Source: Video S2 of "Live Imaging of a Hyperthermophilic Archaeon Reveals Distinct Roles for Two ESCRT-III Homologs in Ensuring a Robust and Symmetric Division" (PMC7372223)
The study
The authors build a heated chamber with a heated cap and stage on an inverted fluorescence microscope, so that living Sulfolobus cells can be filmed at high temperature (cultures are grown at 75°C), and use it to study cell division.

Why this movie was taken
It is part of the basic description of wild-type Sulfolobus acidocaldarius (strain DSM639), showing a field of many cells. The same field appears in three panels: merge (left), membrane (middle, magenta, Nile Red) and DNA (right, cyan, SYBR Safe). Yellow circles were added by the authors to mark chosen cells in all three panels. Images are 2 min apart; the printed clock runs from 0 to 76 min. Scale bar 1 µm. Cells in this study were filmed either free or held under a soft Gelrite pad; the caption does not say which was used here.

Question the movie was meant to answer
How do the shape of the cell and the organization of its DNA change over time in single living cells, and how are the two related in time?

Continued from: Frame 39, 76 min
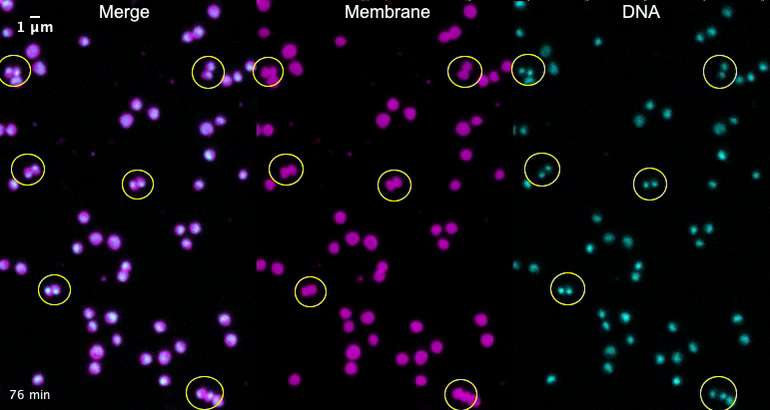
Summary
*Sulfolobus acidocaldarius* has no known mitotic spindle, but each dividing cell must place one nucleoid in each daughter before its envelope closes. All six circled cells do so in the same order. DNA is first a soft patch, then dims and spreads, most clearly in the mid-field cell (4 to 28 min) and the upper-edge cell (about 16 to 30 min). It then compacts into two spots inside a round envelope, which later narrows between them. The upper cell away from the cluster has two spots by 12 min, sharp by 18, and a furrow from 20 to 22. The mid-field cell separates its DNA by 30 to 32 min and furrows from 42 to 44; the upper-edge cell by 34 to 36 and 44; the cell to the left of mid-field has a loose pair from 20, sharp at 40, and a furrow at 48; the cell below sharpens its pair at 62 and furrows from 70. The lowest cell starts with two patches and is lobed by about 28 to 30 min, partly hidden by a neighbour. ESCRT-III with Vps4 probably drives constriction, but neither is labelled. Daughters stay touching, so abscission is unresolved.

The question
The movie answers this clearly for order and partly for timing. Diffuse DNA becomes two compact nucleoids while the cell is still round, and visible constriction follows between them. Frames at 18 to 28 min show this in the upper cell, 32 to 46 min in the mid-field cell, and 62 to 76 min in the cell below. The lag from sharp nucleoids to first furrow is about 2 to 12 min, around 8 in most; from the first loose split it ranges from about 8 to over 25 min. Later imaging at 15 s intervals found a mean of 5.5 min [PMC12557731]. Nucleoids also move further apart, by roughly 10 to 40 percent, as the lobes form. Tilt, shallow furrows and 2 min sampling blur onset times. The movie does not show that separation triggers constriction, and the chosen cells are few.

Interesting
1. DNA dims and spreads before it compacts: in the mid-field cell the peak signal falls to about half its starting level relative to uncircled cells, then rises threefold. The DNA amount cannot do this within one cell, so the signal must report packing, dye binding or focus. Later work describes DNA leaving the membrane for a mobile phase of about 18 min, with separation depending on an assembled ESCRT-III ring [PMC12557731]. Z-stacks with a tagged chromatin protein would separate packing from dye access.

2. In the four isolated circled cells, Nile Red brightens by roughly 15 to 20 percent, partly as a band between the nucleoids, shortly before or as the furrow appears. It could be the first membrane ingression or the cell rounding up; this is a guess. Z-stacks with labelled CdvB1 would test it.

3. The upper cell's daughters stay in contact from 28 to 76 min, with an abrupt elongation and narrower waist at 68 min. In other work most control daughters separated within 20 min of the end of constriction [PMC10017037]. These could share a bridge, adhere, or be unable to move apart. Photobleaching a cytoplasmic marker in one daughter would test continuity.

4. None of the roughly 40 uncircled cells divides or visibly grows in 76 min. With a doubling time of about four hours [PMC13584746], some ten divisions would be expected in the field against the six seen. Imaging might slow earlier cycle stages while committed cells finish, but the sample is small. Varying light dose, temperature and confinement while counting divisions would test it.

